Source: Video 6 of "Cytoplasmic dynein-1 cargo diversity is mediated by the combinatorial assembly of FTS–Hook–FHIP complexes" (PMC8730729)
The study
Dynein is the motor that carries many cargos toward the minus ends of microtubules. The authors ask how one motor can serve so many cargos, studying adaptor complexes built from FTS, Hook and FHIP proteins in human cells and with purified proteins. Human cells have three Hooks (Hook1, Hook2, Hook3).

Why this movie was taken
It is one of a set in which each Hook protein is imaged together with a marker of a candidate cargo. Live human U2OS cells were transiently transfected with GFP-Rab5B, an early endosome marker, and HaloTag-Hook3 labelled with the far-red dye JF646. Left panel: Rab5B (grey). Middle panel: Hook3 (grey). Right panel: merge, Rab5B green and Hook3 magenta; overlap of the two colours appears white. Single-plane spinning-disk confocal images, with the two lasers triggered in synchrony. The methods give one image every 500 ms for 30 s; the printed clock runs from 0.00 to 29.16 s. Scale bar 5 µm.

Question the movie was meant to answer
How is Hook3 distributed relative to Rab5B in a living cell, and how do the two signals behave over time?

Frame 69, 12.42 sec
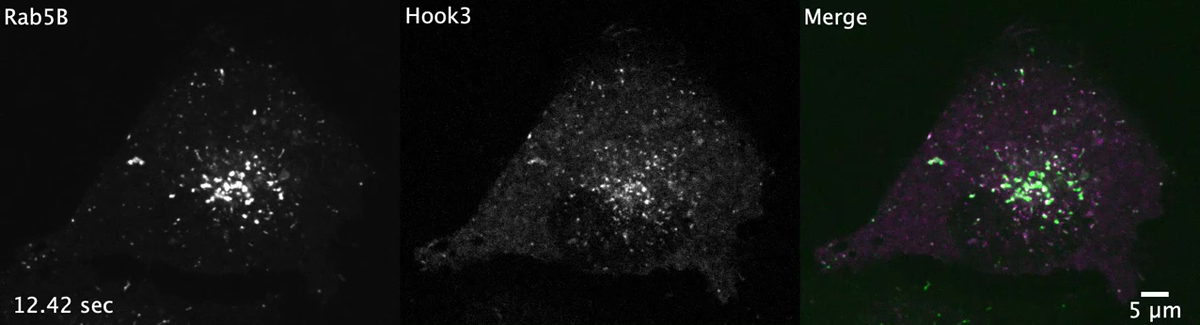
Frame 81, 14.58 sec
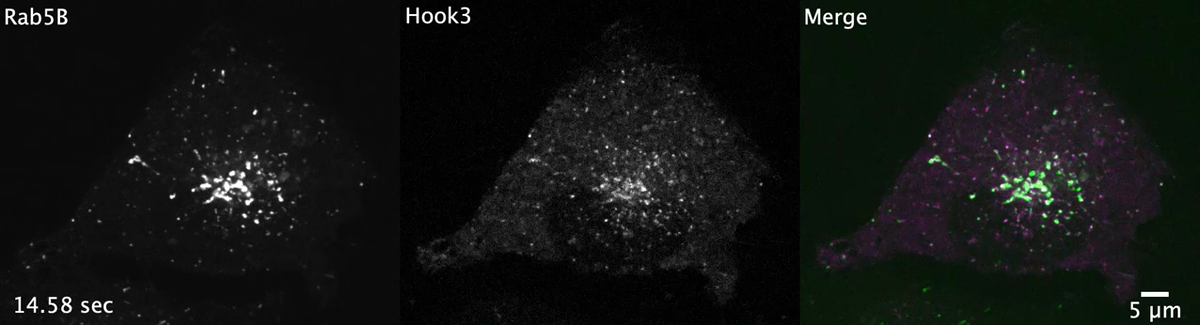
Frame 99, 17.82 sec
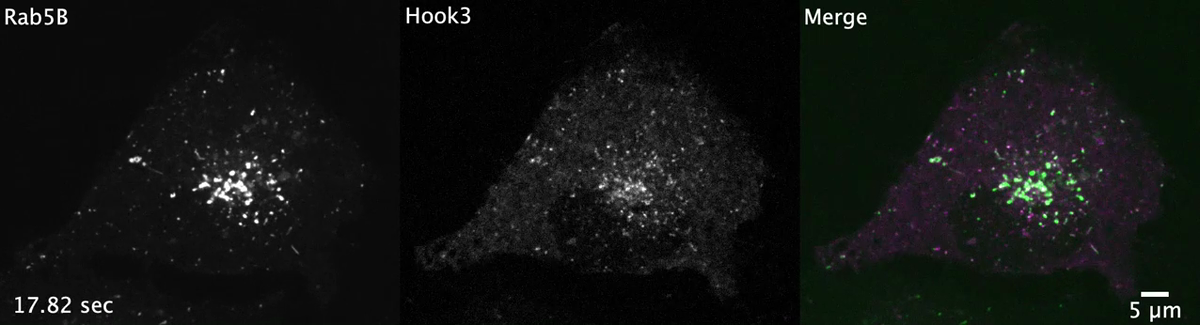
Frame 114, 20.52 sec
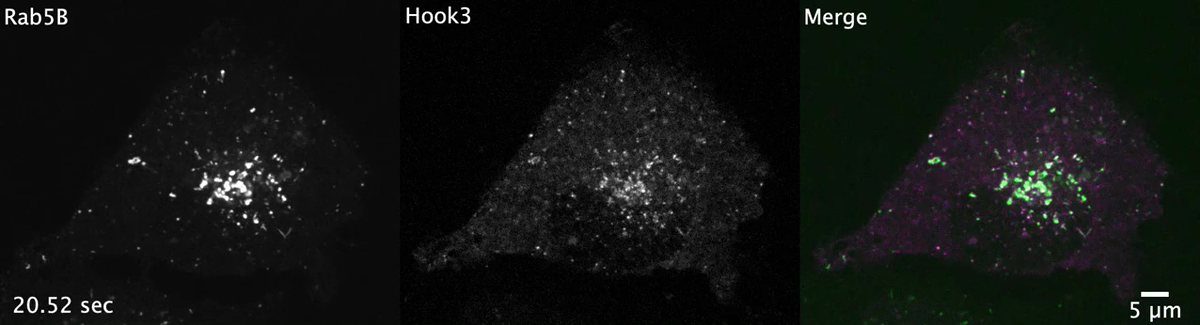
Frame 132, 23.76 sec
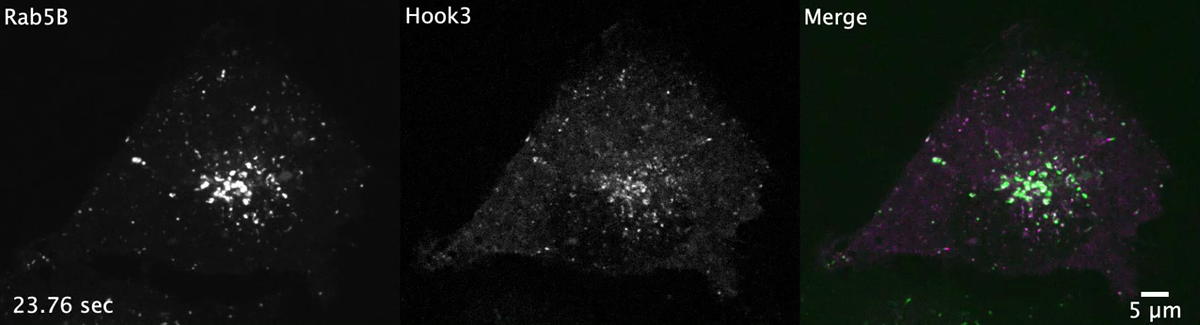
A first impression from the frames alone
One early endosome loses about three quarters of its Hook3 while its Rab5B stays bright. Seen: Hook3 and Rab5B first dip and recover together. From about 12 s Hook3 alone declines, to roughly a quarter of its starting level, while Rab5B is nearly unchanged. The joined endosome outside the cluster keeps its Hook3 over the same period, so general bleaching does not explain the loss. Inference: adaptor occupancy turns over within tens of seconds on a membrane that keeps its Rab5 identity. This could come from release of FTS-Hook3-FHIP, loss of another binding partner, or removal of a Hook3-rich subdomain.

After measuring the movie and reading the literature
One endosome loses Hook3 but keeps Rab5B
In one living cell, one well-isolated early endosome loses about three quarters of its dynein adaptor Hook3 within half a minute while keeping its identity mark Rab5B; most endosomes beside it do not, and whether the Hook3 is released or carried off by a neighbouring structure is untested.

First, what cannot be tested: there is no z-stack, no FHIP1B in this cell and no FRAP, so the cause of the loss stays open. The finding rests on one endosome in one cell.

Hook3 reaches dynein, and its partner FHIP1B grips GTP-bound Rab5 on early endosomes. If the adaptor simply followed Rab5, both signals should change together. On one isolated endosome they part. Hook3 falls from 40 to 10 units in 29 s. Rab5B is clipped by the display, so its constancy could mislead; fitting a clipped spot gives a loss of only 9%. The cell as a whole loses about 12% of Hook3, and the change is far outside random-aperture noise. The reader's timing is wrong: loss starts by about 5 s, and three steps or a 22-s exponential fit equally.

The behaviour is unusual. Of 16 isolated Rab5B-stable endosomes two fall below half, and one of those also loses 22% of its Rab5B; the median is 0.84. Hook1 gives 0 of 19 and FHIP1B 0 of 80, though crosstalk makes FHIP1B uninformative. So no other movie repeats it, and it should not be widened to early endosomes in general.

Where does the Hook3 go? In the first 11 s it disappears without reappearing in wider discs, which favours release, although passing neighbours blur that sum. Later evidence is against me. Rab5B elongates between about 10 and 25 s, its two ends carry unequal Hook3, and at 22 to 27 s a Hook3 spot as bright as the residual target lies about 1 um away while the wider disc gains Hook3. The last step may be a small carrier separating. Such neighbours are of ordinary brightness for this region, so this is not shown either. I put release at 50% and separation at 33%.

Slowing of the endosome accompanies the loss, but the link vanishes in differenced data and across the population. 'Turnover within tens of seconds' claims more than a net loss on one object can show.

The paper shows this cell as a maximum-intensity time projection, which hides loss, and its model draws the adaptor attached. A later paper calls Hooks persistently bound to cargo; APPL1 leaving single early endosomes is established. What is new is one possible exception for Hook3. Three papers that might bear on it could not be opened. Volumetric imaging of Hook3, FHIP1B and Rab5B together would decide.

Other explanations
1. Hook3-rich subdomain or unresolved second carrier separates (about 33%). For: Rab5B elongation at about 10 to 25 s (axis ratio 1.42 to 1.71, back to 1.23), unequal ends, the equally bright Hook3 neighbour at 22 to 27 s, and another Hook3 spot at 8 to 10 px just after the 11 s step. Against: those neighbours are no brighter than the median random neighbour by much (42 to 50 against a median of 40, 90th percentile 71), the early loss is not recovered in wider discs, and Rab5B stays level.
2. Focus or z-motion (about 7%). For: shared dip at 5 s. Against: Rab5B recovers and then stays.
3. Noise or picking the extreme (about 7%). It is the lowest of 21, but far outside the random range.
4. Bleaching or display drift (about 3%). Against: at most 12%, while other spots rise.
5. Loss linked to slowing: step size falls 1.59 to 0.38 px and correlates with Hook3 (0.58), but the differenced value is -0.09 and the population rho 0.07, p=0.77. Not supported.

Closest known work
Nearest for the kind of event: PMC10397212 (opened by passages), APPL1-to-EEA1 conversion; APPL1, which binds with Rab5 and phosphoinositides, desorbs from individual early endosomes. Same: a Rab5-linked protein leaves a persisting early endosome. Different: the protein; Hook3 not in the passages read.
Nearest for the system: PMC10798859 (opened by passages) says Hooks remain persistently bound to cargo, citing Bielska 2014, Olenick 2019 and the source paper. What is left as new is one apparent exception.
PMC8730729 (source, opened by passages): Hook3 on Rab5B endosomes, no occupancy over time.
PMC11996680 (opened by passages): FTS-HOOK3-FHIP1B structure and proposed Rab5 site; no residence time in the passages read.
PMC4148197 (opened by passages): review of fungal Hook on early endosomes; no turnover in the passages read.
Not openable (ids from memory): PMC3998801 (Bielska 2014), PMC6314548 (intended Olenick 2019), PMC2705806 (intended Zoncu 2009). A published Hook exchange value is therefore not excluded.

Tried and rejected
Panel offset: none. Aperture size: no effect. Rab5B saturation: corrected by a clipped fit. Outside-cell noise: steady. Drift: under 1 px. Motility link: not supported. FHIP1B comparison: uninformative, since FHIP1B and Rab5B pixels correlate at 0.95 under simultaneous acquisition and crosstalk is possible. Hook2 control: too few tracks. Search for a departing Hook3 object: my first report said none was seen by eye; measurement found neighbours of ordinary brightness, one as bright as the residual target late on, so that statement is withdrawn.

